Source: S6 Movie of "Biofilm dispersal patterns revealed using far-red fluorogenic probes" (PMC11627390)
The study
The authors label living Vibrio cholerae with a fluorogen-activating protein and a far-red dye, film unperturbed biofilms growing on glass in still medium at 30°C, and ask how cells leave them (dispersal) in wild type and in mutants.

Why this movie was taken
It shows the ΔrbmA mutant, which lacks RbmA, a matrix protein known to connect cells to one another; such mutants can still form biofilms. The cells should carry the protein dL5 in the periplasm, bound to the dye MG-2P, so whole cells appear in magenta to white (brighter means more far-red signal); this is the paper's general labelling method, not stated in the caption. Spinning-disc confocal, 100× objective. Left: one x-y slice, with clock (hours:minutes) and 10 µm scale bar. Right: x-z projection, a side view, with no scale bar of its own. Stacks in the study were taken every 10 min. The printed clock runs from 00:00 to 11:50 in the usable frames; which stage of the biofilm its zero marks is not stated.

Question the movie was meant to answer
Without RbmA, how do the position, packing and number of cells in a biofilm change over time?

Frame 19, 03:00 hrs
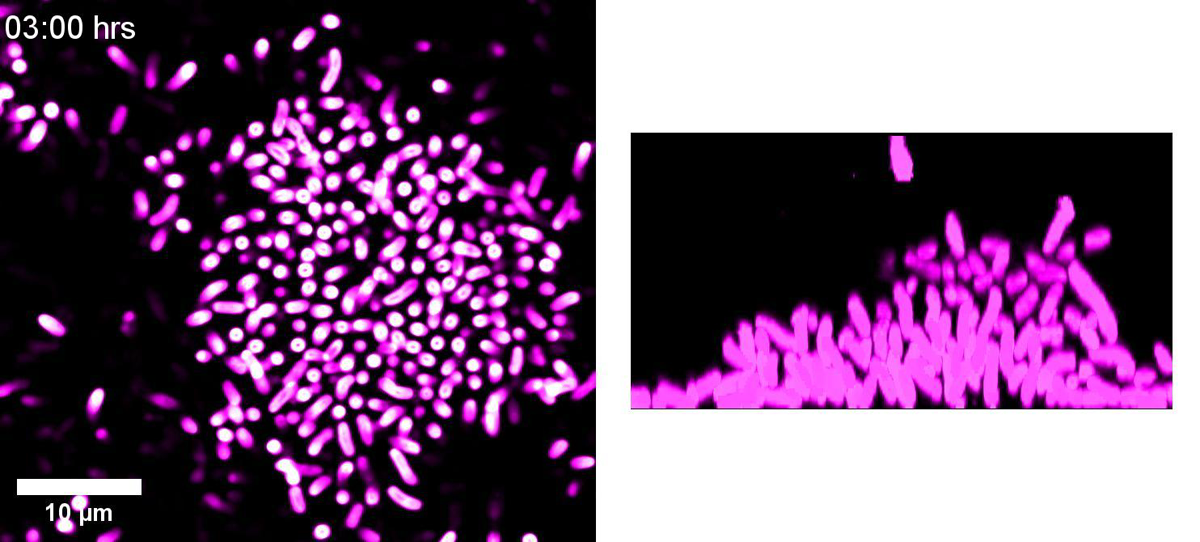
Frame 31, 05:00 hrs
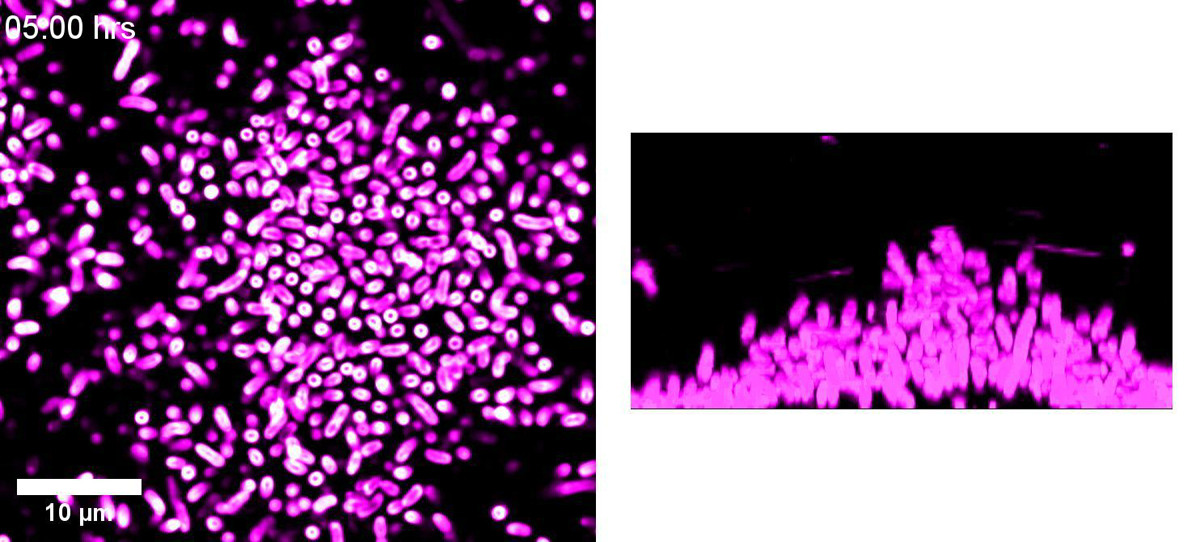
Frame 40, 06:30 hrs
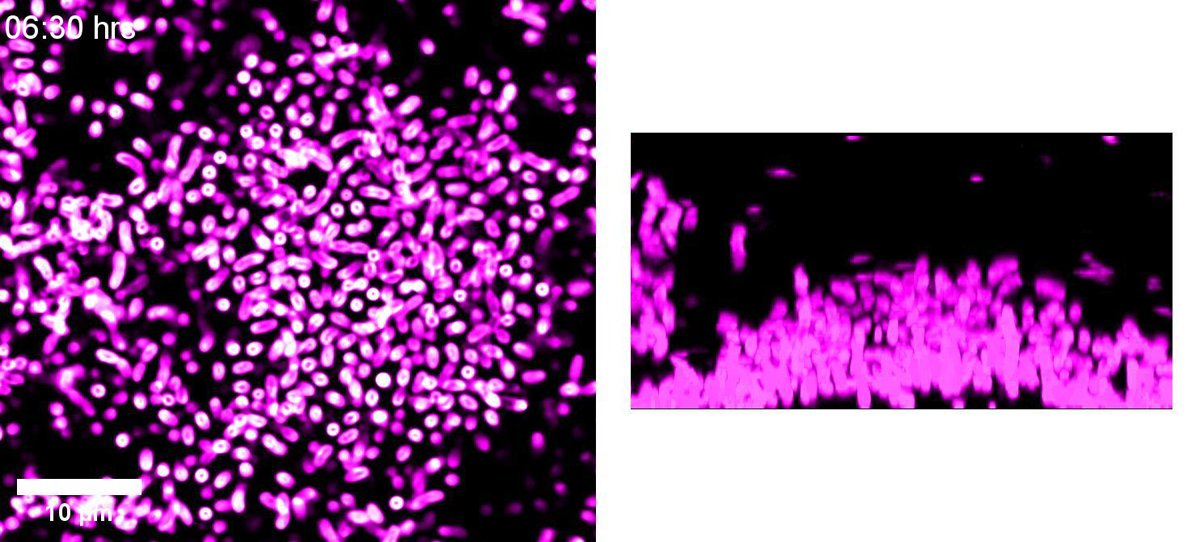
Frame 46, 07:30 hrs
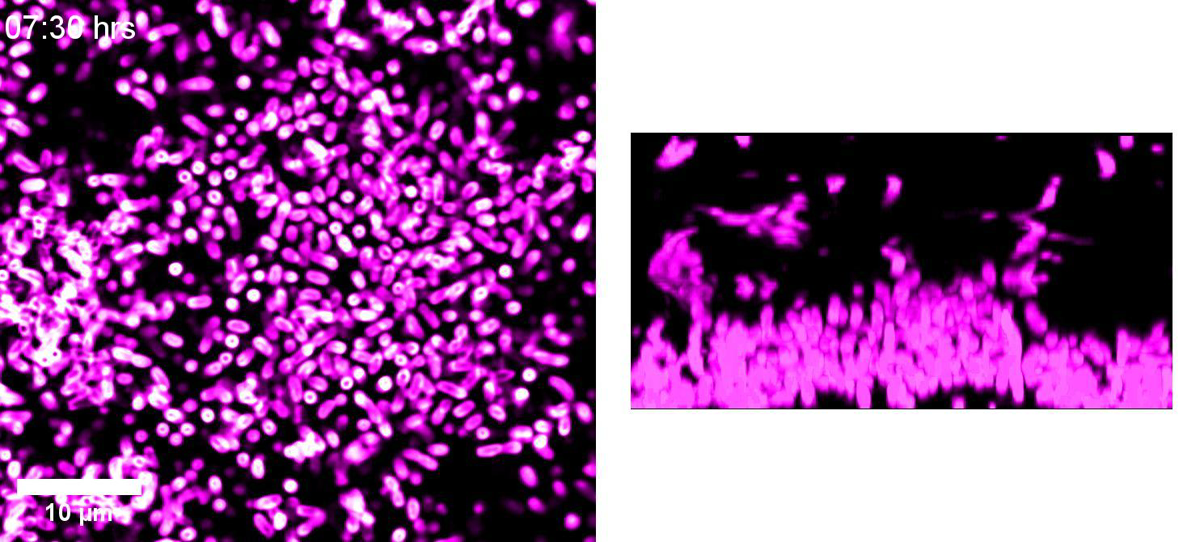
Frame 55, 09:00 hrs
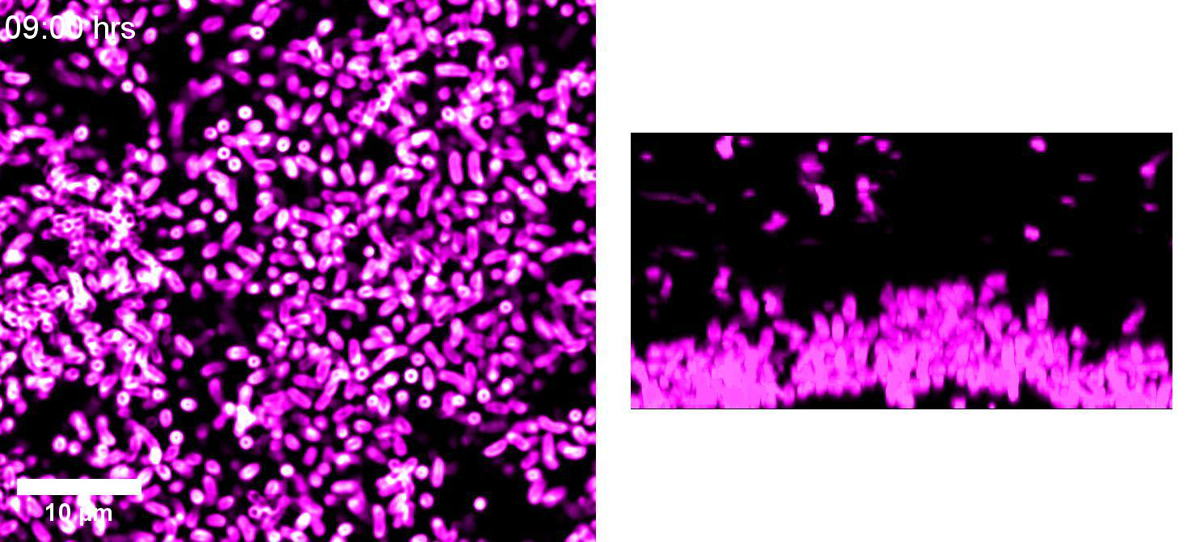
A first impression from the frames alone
The mound hollows from below and becomes an arch standing on its flanks, hours before it collapses. Seen: dark notches open between the feet of upright cells from about 01:40. They join under more than half the core by 05:00 and leave almost the whole core clear of the glass by 10:00. Its underside stays fairly level, and the flanks keep covering the glass until late. By 10:40 the gap also reaches below much of one flank, so the layer appears to hover. The summit sinks from about 05:30, so the core is then losing thickness from above and below. Inference: compression from growth could buckle the core off the glass, since the gap opens during net growth. Basal cells could also leave or die, or lose their label in a starved or oxygen-poor interior. The notes record the lost contact; the new points are the arch shape and the thinning from both faces. A layer already free underneath would explain how a mound could fail in one step.

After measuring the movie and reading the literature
Mutant biofilm core loses its glass footing piecemeal
In the one filmed cholera-bacterium biofilm lacking a cell-to-cell glue protein, the glowing feet of the central cells disappear from the glass patch by patch over about eight hours, leaving a dark gap under the core while the edges stay down, before the whole mound falls apart.

Two limits come first. Only one ΔrbmA biofilm was available, and neither the emptiness of the gap nor the fate of the lost feet could be tested: there is one label, and my test for upward movement failed its positive control.

What is seen is clear. A Vibrio cholerae biofilm without RbmA, the protein linking cells to one another, loses its labelled footing under the centre hours before it falls apart. The gap covers 0.15 of the core at the start, 0.41 at 02:30, 0.69 at 05:00 and 0.96 at 10:00, while both flanks stay near zero for most of that time. The right flank starts clearing at 10:40, and the next frame is the collapse. The first reader was right about the gap, but at 01:40 core and flanks are alike (0.21 against 0.18 and 0.28), the gap grows mainly sideways, and most of the late thinning is from the top.

The gap opens in steps. Feet stand at fixed positions for hours, then vanish within a ten-minute frame. In 24 of 29 core blocks at least 60% of the rise came in one frame (largest step chosen). This speaks against a smoothly buckling sheet, though neighbouring blocks sometimes step together, so small patches may release at once. The underside often sags back slightly afterwards (18.5 to 16.75 px). Four of 19 abrupt losses were in the right flank, so sudden loss is not unique to the core.

Simple artefacts are unlikely but not excluded. One stub stays on the bottom while the space above it clears, so focus did not drift. None of four other strains' movies shows a broad gap, yet ΔrbmB rises from 0.06 to 0.36 and wild type from 0.00 to 0.24, and these biofilms are denser. The paper describes denoising and top-hat filtering, which could hide dim or dead cells.

I favour true loss of basal cell bodies, at about 55%, with death or label loss next at 27%. The paper reports the abrupt collapse but, in what I read and viewed, no gap at the glass. The nearest opened paper shows ageing ΔrbmA cells shedding their polysaccharide coat, a plausible but untested cause. What remains new is the timed, patchwise basal loss in this biofilm. That it causes the collapse is a guess. The lowest planes of the other ΔrbmA stacks would show whether it repeats; a dead-cell or membrane stain would show whether the space is empty.

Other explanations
1. Growth compression buckles the core off as a sheet (about 8%). For: part of the opening coincides with net growth; some neighbouring blocks step together. Against: steps are scattered from f7 to f61, the ceiling stays level rather than highest in the middle, and 24 of 29 blocks step abruptly. Decisive test (tracking the same cells upward): attempted, failed its control.
2. Basal cells die, lyse or lose dL5/MG-2P signal in place (about 27%). For: one label; abrupt loss suits lysis; processing can turn dim cells black; weak darkening in ΔrbmB and WT. Against: the label works without oxygen according to the paper; flank cells and one stub keep signal at the same depth. No dead-cell stain, so not excluded.
3. Optical or processing artefact (about 10%): focus drift, field curvature, axial blur shrinking as cells dim, per-slice filtering. Against: the stub and rim stay at the bottom, and smooth dimming would not give one-frame steps; 4 of 4 other movies lack a broad gap. They are not matched in density.
4. Secreted matrix fills the space and lifts cells: untestable here; would be a cause of the best explanation rather than an alternative to it.

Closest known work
Nearest opened: PMC11695861 (Moreau et al. 2025; passages read). Same: ageing ΔrbmA biofilms; cells stop making VPS, RbmB trims it, cells leave, also as aggregates. Differs: the ΔrbmA images are at z = 4 um; no gap at the glass in the passages read. Left as new: the timed, patchwise loss of the core's basal signal with the rim still down, in one biofilm.
PMC11627390 (source; opened): same movie and its abrupt collapse; no basal gap.
PMC10102183 (Huang et al. 2023; passages read): Bap1/RbmC anchor biofilms to glass; no progressive core release in the passages read.
PMC10746223 (abstract only): P. aeruginosa dispersion leaves central voids; other species, basal position not compared.
PMC8579398 (abstract only): E. coli macro-biofilms form delaminated buckles on hydrogel; centimetre scale.
PMC8599862 (abstract only): cell reorientation in growing V. cholerae biofilms; background.

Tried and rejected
Matching x-z to rows of the x-y slice for scale and projection depth: weak and favours small scales by overfitting. Vertical flow by cross-correlation: cumulative shifts inconsistent between layers. Per-event lift test: positive control failed (37% recovered; 39% of null near zero); single events disagree (for example f19 x306 best at 18 px upward or downward-ambiguous shift, f7 x346 best at zero), so none is used. Focus drift: rejected by stub and rim. Second and third stub candidates (x 371, 383): dark or faint at the base through most of the gap period, so not fiducials; the drift check rests on one stub plus the rim. Looped playback removed.

